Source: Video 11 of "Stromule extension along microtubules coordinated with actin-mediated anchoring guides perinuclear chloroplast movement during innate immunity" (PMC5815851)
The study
The authors image leaf epidermal pavement cells of Nicotiana benthamiana to test how microtubules and actin filaments relate to stromules (thin stroma-filled tubes that extend from chloroplasts) and to chloroplast movement. They use fluorescent markers, cytoskeletal drugs, gene silencing and an immune elicitor.

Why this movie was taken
It is part of the drug tests, with all three structures marked in one cell. The leaf was infiltrated with the actin inhibitor cytochalasin D (200 µM), aiming for partial disruption of actin. Cyan: NRIP1-Cerulean (stable transgenic), in the chloroplast stroma, showing chloroplast bodies and any stromules. Magenta: Citrine-mTalin, actin filaments. Yellow: TagRFP-MAP-CKL6, microtubules. Both cytoskeletal markers are transiently expressed. Single merged panel; two chloroplasts are in view. Each frame is a maximum intensity projection of a confocal z-stack; 105 time points, 39 s apart, about 68 min; clock printed top right. Scale bar 10 µm.

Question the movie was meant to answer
After cytochalasin D treatment, what happens over time to the actin filaments, the microtubules, the stromules and the position and shape of the two chloroplasts?

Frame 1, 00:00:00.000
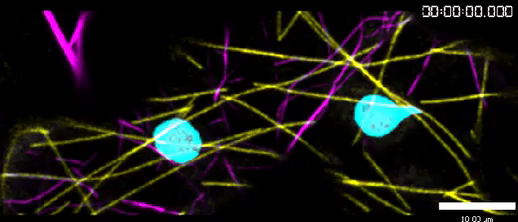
In this leaf pavement cell, a thin layer of cytoplasm pressed against the wall by the vacuole holds two chloroplasts among cortical microtubules and actin filaments. Chloroplasts can push out stromules, tubes of stroma bounded by the envelope. Earlier work in plants implicates actin and myosin in chloroplast movement and anchoring, while microtubules have been proposed to guide stromules. Cytochalasin D caps actin barbed ends and blocks their growth, so partial actin loss tests what each network contributes.

The actin network already looks partly disrupted: mTalin marks many short, scattered pieces, especially around the rounder chloroplast, yet several long bundles survive near the other. There is no pre-drug frame, so I can't say how much was lost. The microtubules appear largely intact, with MAP-CKL6 marking long, straight, crossing filaments.

The two chloroplasts, each roughly 6 µm across, differ. One is round with no visible stromule. The other is drawn into a teardrop, its stroma tapering for a few micrometres to a point where microtubules run together. This beak could be a stromule starting, a retracting one, or an envelope held under tension. Its alignment suggests microtubule association, but a z-projection can't prove contact. Small NRIP1-poor spots within the bodies are probably thylakoid stacks or starch excluding stroma.

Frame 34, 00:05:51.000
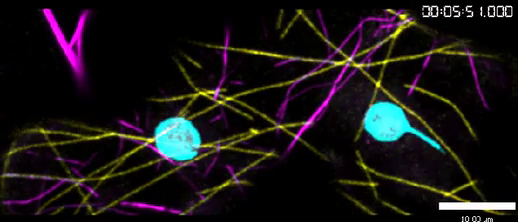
The teardrop chloroplast pushes its beak out into a true stromule, so the beak was an early extension. NRIP1-marked stroma narrows into a tube whose tip advances at roughly 2 µm/min, reaching about 8 µm long by 3:54, then shortens to about 5-6 µm by 5:51. As the tube forms, the body loses its taper, rounds up and shifts 1-2 µm in the stromule's direction.

During growth the tip follows a curved microtubule and converges on it; after shortening it lies slightly off that filament. This fits microtubule-guided extension and loss of attachment, perhaps through a motor or a dynamic microtubule end, but overlap in projection can't show pulling. MAP-CKL6 filaments keep turning over: a neighbouring parallel microtubule disappears before peak extension, and the one crossing the body is gone by the end.

No mTalin-marked filament lines the stromule, and surviving actin bundles barely change, so visible actin isn't needed along its path; finer filaments could escape detection. The other chloroplast stays put, raising only a brief small bump.

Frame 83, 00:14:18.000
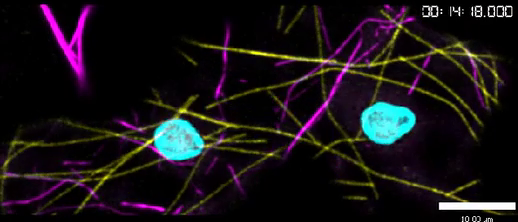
The stromule collapses completely between 5:51 and 6:30: its roughly 5-6 µm are absorbed within one 39 s interval, so it withdraws at 8 µm/min or more, about four times faster than it grew. The body meanwhile widens from about 6 to 7 µm into a blunt lobe on that side. NRIP1-poor patches in the lobe suggest that it holds thylakoids or starch as well as stroma.

The guiding microtubule still runs past the lobe after the stromule has gone, so detachment, rather than loss of the track, probably allowed the recoil. The microtubule then shortens from its far side, across the body. At 7:48 its receding end meets the lobe, which is briefly drawn out again into a short beak; by 8:27 the filament has vanished and the beak is blunt. The envelope may have held that microtubule end for a moment. Another microtubule grows across the body between 9:45 and 13:39, and a third reaches the lobe at about 11:42. By 14:18 both have shrunk back without drawing out a stromule, so passing microtubules are not sufficient.

The other chloroplast forms a small corner from about 11:03, where microtubules run past: possibly a new beak. Both chloroplasts stay put and the surviving actin bundles hardly move, consistent with residual actin anchoring them, though this doesn't prove it.

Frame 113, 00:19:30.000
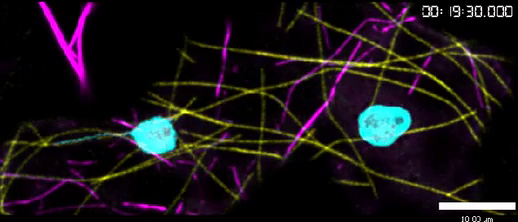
The rounder chloroplast now extends a long stromule and then moves after it. Its small corner near 11:03 did not become the stromule. Instead, the body flattens against a microtubule on its upper side by about 15:36, and by 16:15 stroma runs out along that filament, reaching about 10 µm. The tip advances at about 4 µm/min until 18:12, then slows to about 2. Because much of the filament is already there, a kinesin-like motor or other microtubule attachment is a plausible driver, but only a guess.

A second, short tube stretches the opposite way along the same line until 18:12. By 19:30 it has gone, the body has rounded up and has shifted about 2.5 µm toward the long stromule. This looks like opposing pulls released on one side. The body slides past nearby mTalin-marked fragments that stay in place, so they neither carry it nor hold it firmly; they may still help hold the stromule.

Beside the other chloroplast, a microtubule grows out at about 3 µm/min without drawing out stroma.

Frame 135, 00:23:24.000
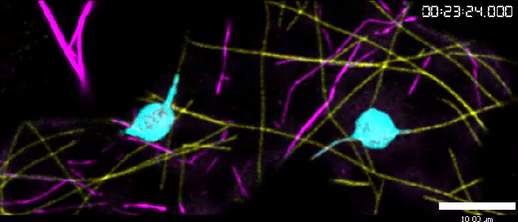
Both chloroplasts are now extended in two directions at once, and their bodies shift as the stromules change. From the former teardrop chloroplast, stroma runs out along a microtubule already present at 19:30, at about 3 µm/min. The tip stops about 6-7 µm out, near where that filament ended, as expected if microtubule attachment sets its reach. A beak, then a tube of about 2 µm, follows a microtubule on the opposite side. The body loses its blunt lobe, narrows and moves about 1 µm toward the longer stromule.

The other chloroplast's long stromule appears to switch tracks. By 20:09 its microtubule has shrunk to a remnant and the tube is about 4 µm shorter, now beside a neighbouring microtubule, along which it regrows to about 10 µm by 22:06. It then collapses to a stub by 22:45, at 12 µm/min or more, although that second microtubule remains, so detachment is likely. Meanwhile a faint new tube on a different microtubule fills with stroma and reaches about 4 µm, and the body moves nearly 2 µm that way.

At 22:45 this body lies flat against an mTalin-marked bundle, with a brief corner along it, so actin may touch the body. No mTalin-marked filament lines the long stromules, again favouring microtubules as their guides; whether they pull remains inferred.

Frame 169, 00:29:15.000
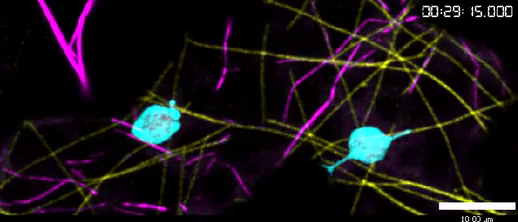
The stromules now behave like tethers that can hold or let go. On the rounder chloroplast, the roughly 4 µm stromule collapses between 24:03 and 24:42 to a small NRIP1-filled knob, although its microtubule is still there. This supports detachment rather than track loss. The knob persists where microtubules cross, perhaps still held, while the opposite stub is absorbed and the body rounds up with little displacement.

The other chloroplast moves about 2 µm, mostly by 27:18. Its short stromule keeps its tip nearly fixed on a microtubule, lengthening as the body moves away. Its longer one peels off its curved microtubule by 24:42, yet the tip barely moves while the body approaches, so something else probably holds it. By 29:15 that tube is shorter, with a forked tip among crossing microtubules, possibly from attachment at two points.

Most mTalin-marked bundles stay put and none lines either stromule. The body's partly sideways path suggests combined pulls, but the force source remains unseen.

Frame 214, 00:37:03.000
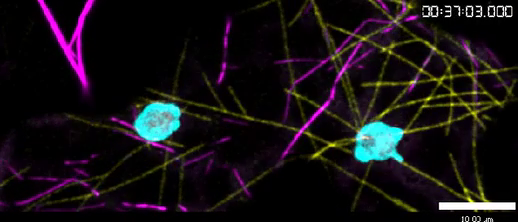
Microtubule turnover around the former teardrop chloroplast redirects its stromules. Its forked stromule swings sideways by 30:33 to about 5 µm, then shortens and thickens, forks again by 34:27 and is absorbed into a lobe by 35:06. Microtubules thin out on that side, so the tip probably loses one attachment and catches others. The opposite stromule shrinks to a beak by 31:51 although its microtubule persists, again favouring detachment. After the forked tube is absorbed, the body shifts about 1 µm away from it, as expected if a restraint was released. By 37:03 a new stub of about 2 µm follows a microtubule already there at 34:27.

One long microtubule shortens by more than 10 µm in 39 s (at least 16 µm/min), so tracks can vanish about as quickly as the fastest stromule collapse so far.

The other chloroplast keeps its knob through 33:48, then absorbs it by 34:27 with little net movement. Major mTalin-marked bundles stay fixed while some short fragments change, and none lines the moving stromules.

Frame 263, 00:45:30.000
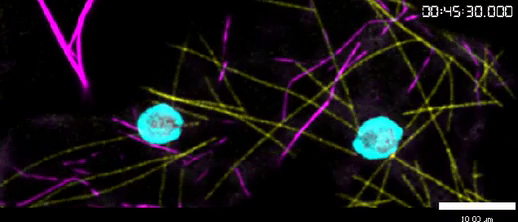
After one more short-lived extension, both chloroplasts enter a quiet phase without stromules and stay nearly in place, shifting by only about 0.5 µm. The former teardrop chloroplast's new stub first lengthens along its microtubule to about 3.5 µm by 37:42. It then withdraws at 3.5 µm/min or more to a short, thick stub by 38:21, leaves only a small corner at 39:00 and is soon absorbed. Its microtubule remains, ending visibly at the envelope, so the stromule again probably lost its grip rather than its track. The corner on the opposite flank lasts longer, then blunts by about 41:36 as the microtubules converging there disappear, leaving a rounder body.

The microtubules keep turning over. By 41:36 one runs past the envelope where the stub had been, yet draws out no stroma, so contact in projection is still not sufficient. A small spot where mTalin and MAP-CKL6 signals seem to overlap persists there from about 40:57; it may be an actin patch or attachment site, but that is a guess.

The major actin bundles stay fixed. Stillness without stromules fits stromules guiding the earlier movements, though residual actin could also hold the bodies.

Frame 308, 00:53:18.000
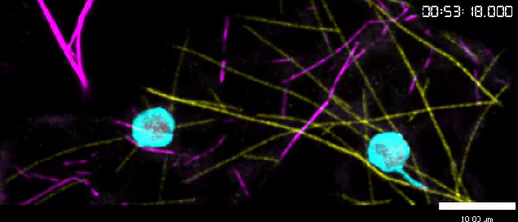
The former teardrop chloroplast breaks its quiet phase with a new stromule, and the body follows it. Through 50:42 it holds still, even though a growing microtubule crosses its upper edge by 47:27, so contact in projection is again insufficient. At 51:21 its lower flank tapers, and by 52:00 stroma protrudes about 3 µm, its tip meeting a bowed microtubule or bundle. At 52:39 the trailing flank is drawn into a brief spike of about 1 µm, possibly a last restraint; by 53:18 it has gone. By then the tip has advanced at about 3.5 µm/min along the bundle, the tube is over 4 µm long, and the body has moved roughly 2 µm the same way and rounded up. The small mTalin/MAP-CKL6 spot at this flank, present at 50:42, is gone by 51:21; its release may have helped, or the taper may have disrupted it.

The other chloroplast shifts almost 1 µm after 52:00 without a visible stromule, as microtubules beside it disappear. From 52:39 a microtubule grows out from its lower flank, and by 53:18 the straight mTalin-marked bundle beneath that flank starts to bend there. Small displacements therefore need not involve stromules; microtubules or actin attached to the body could act. Other major actin bundles stay fixed, and none lines the stromule.

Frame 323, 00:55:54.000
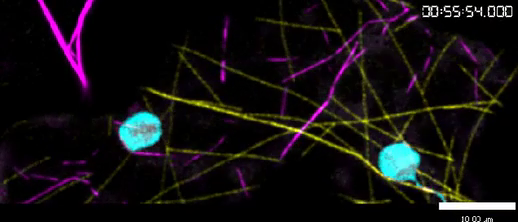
The former teardrop chloroplast keeps following its stromule. By 54:36 the tip has advanced another 3 µm or so along the bowed microtubule, stretching a straight tube of at least 5 µm to the edge of the imaged area. The body moves about 2 µm the same way by 55:54, so the visible tube shortens from the body end. That fits a tip held ahead of the body, but the true tip may now lie out of view.

The other chloroplast slides almost 2 µm the opposite way, and actin bends with it. The mTalin-marked bundle under its lower flank folds from a nearly straight line into a sharp angle by 54:36, the vertex displaced by about 1.5 µm. The body is drawn into a corner at that vertex, where the microtubule that grew out earlier also meets it. Envelope, actin and microtubule therefore appear linked there: a pull along the microtubule could move both, or the moving body could push the bundle aside. A beak on the upper flank, with a stub of about 1 µm by 54:36, is gone by 55:54; it points across the direction of travel, so it probably did not pull the body. A trailing-side microtubule touching the envelope disappears as the slide continues, perhaps releasing a restraint. Actin-based movement can't be excluded here.

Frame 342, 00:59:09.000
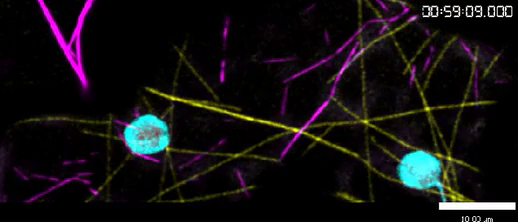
The former teardrop chloroplast keeps following its stromule, which now bends around what looks like a side attachment. By 56:33 the tube leaves the bowed microtubule bundle and runs straight for about 3 µm to a sharp kink, then turns along a nearly upright microtubule. A slack tube need not hold such a corner, so the kink probably marks a grip where microtubules meet. It stays within about 1 µm while the body creeps forward, then the body jumps roughly 2 µm between 57:51 and 59:09, taking up nearly all the stroma between itself and the kink. A slight taper on the trailing side just before the jump hints at a restraint letting go. The tip is still out of view.

The other chloroplast moves sideways along its folded actin bundle, then draws back by about 1 µm without a stromule. The mTalin-marked bundle tilts but stays folded, and by 58:30 a narrow gap separates it from the body while its vertex still meets the microtubule. The body's push alone need not explain the fold; the microtubule may help hold it. Elsewhere one microtubule loses about 15 µm from one end, at up to 8 µm/min. The other major mTalin-marked bundles stay nearly fixed, and none lines the stromule.

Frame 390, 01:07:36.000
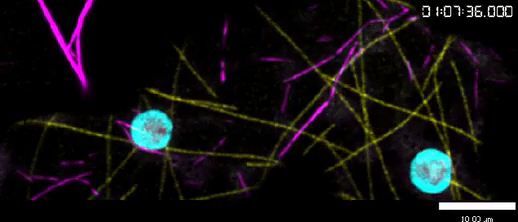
The former teardrop chloroplast catches up with its stromule and absorbs it completely, then stops. Its body moves another 2 µm toward the kink by 60:27, leaving only a short beak. That beak broadens into a lobe by about 61:45, shrinks to a bulge by about 63:00 and is gone by 64:21, so the previously unseen tip must also have come in. The bowed microtubule running under the body is lost over the same time: its far side vanishes by 62:24, leaving a short piece beside the lobe, and that goes next. Loss of the track may have helped release the stromule.

The rounded body then barely moves, one side still flattened against upright microtubules, so contact alone neither draws out stroma nor moves it. The other chloroplast drifts back about 1 µm by 61:06 and stays. The folded mTalin-marked bundle at its flank moves back with it and its angle softens, so actin and chloroplast still seem mechanically coupled, although which one moves the other can't be told.

Microtubules keep turning over, one growing at about 3 µm/min, while other major mTalin-marked bundles remain nearly fixed. To the end, stromules follow microtubules and often precede movement in their direction; the pulling force remains inferred.

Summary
Two chloroplasts lie in the thin cortical cytoplasm of a pavement cell, where cytochalasin D has left short mTalin-marked fragments and several stable bundles among continually turning-over microtubules. The envelope pushes out stroma-filled stromules that mostly run along microtubules, growing at about 2-4 µm/min and often collapsing faster, at 8-12 µm/min or more. The teardrop chloroplast extends its beak to about 8 µm by 3:54 and retracts it by 6:30. The rounder one extends about 10 µm by 19:30 and shifts toward that stromule; by 22:45 both have stromules on two sides. Tubes then detach, fork or are absorbed, and both bodies stay almost still without stromules from about 39:00 to 50:42. From 51:21 the former teardrop chloroplast sends a stromule along a microtubule bundle, follows it, and jumps about 2 µm toward a kink between 57:51 and 59:09. It absorbs the stromule by 64:21 and stops, roughly 10 µm from its start. The rounder chloroplast slides without a leading stromule from 52:39, an actin bundle folding at its flank, and ends only about 4 µm from its start.

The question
Partly answered. Microtubules persist as a network but turn over throughout. Actin stays fragmented; major bundles are nearly fixed, short pieces change, and one bundle under the rounder chloroplast bends as that body moves (53:18-61:06). Stromules extend along microtubules (3:54, 19:30, 23:24, 53:18), with no visible actin along them. The bodies deform into teardrops, lobes and beaks, round up as stromules are absorbed, and often move toward a stromule (19:30, 53:18-60:27). Some small shifts occur without stromules, and microtubule contact alone often does nothing. This supports microtubule guidance and stromule-directed movement, but not proof of pulling. A cell from the same study with no drug mentioned (Video 9) has a connected mesh of long actin bundles, with a different actin marker, and there too a body moves after a shortening stromule. Without pre-drug frames of this cell, what actin loss changed can't be told, and undetected fine filaments may remain.

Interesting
1. Stromules collapse while their microtubule remains (6:30, 22:45, 24:03-24:42, 37:42-38:21), yet one seems to lose its track and continue on a neighbour (19:30-22:06). Attachment to the track, perhaps through a kinesin-like motor, may therefore be what fails. Moderately sure; projection could mislead. Test: faster, thinner-section imaging with a labelled candidate motor, plus its silencing.

2. One stromule forks (29:15, 34:27) and another holds a sharp kink while the body approaches (56:33-59:09). The envelope may grip at several points. In other work, stromule branching follows ER tubules, and ER contacts shape plastids (PMC10726010). The shapes are clear; the cause here is a guess. Test: label ER and plasma membrane, and cut the tube with a laser on either side of the kink to see which part recoils.

3. The mTalin-marked bundle under the rounder chloroplast folds at a point where the envelope and a microtubule meet, and partly straightens when the body drifts back (53:18-61:06). Surviving actin seems mechanically coupled to the body, and may anchor it elastically. Which part pulls is unknown, and mTalin itself may stabilise actin. Moderate confidence in coupling, low in anchoring. Test: ablate this bundle, or the microtubule at the fold, and watch which parts recoil; repeat with another actin marker.

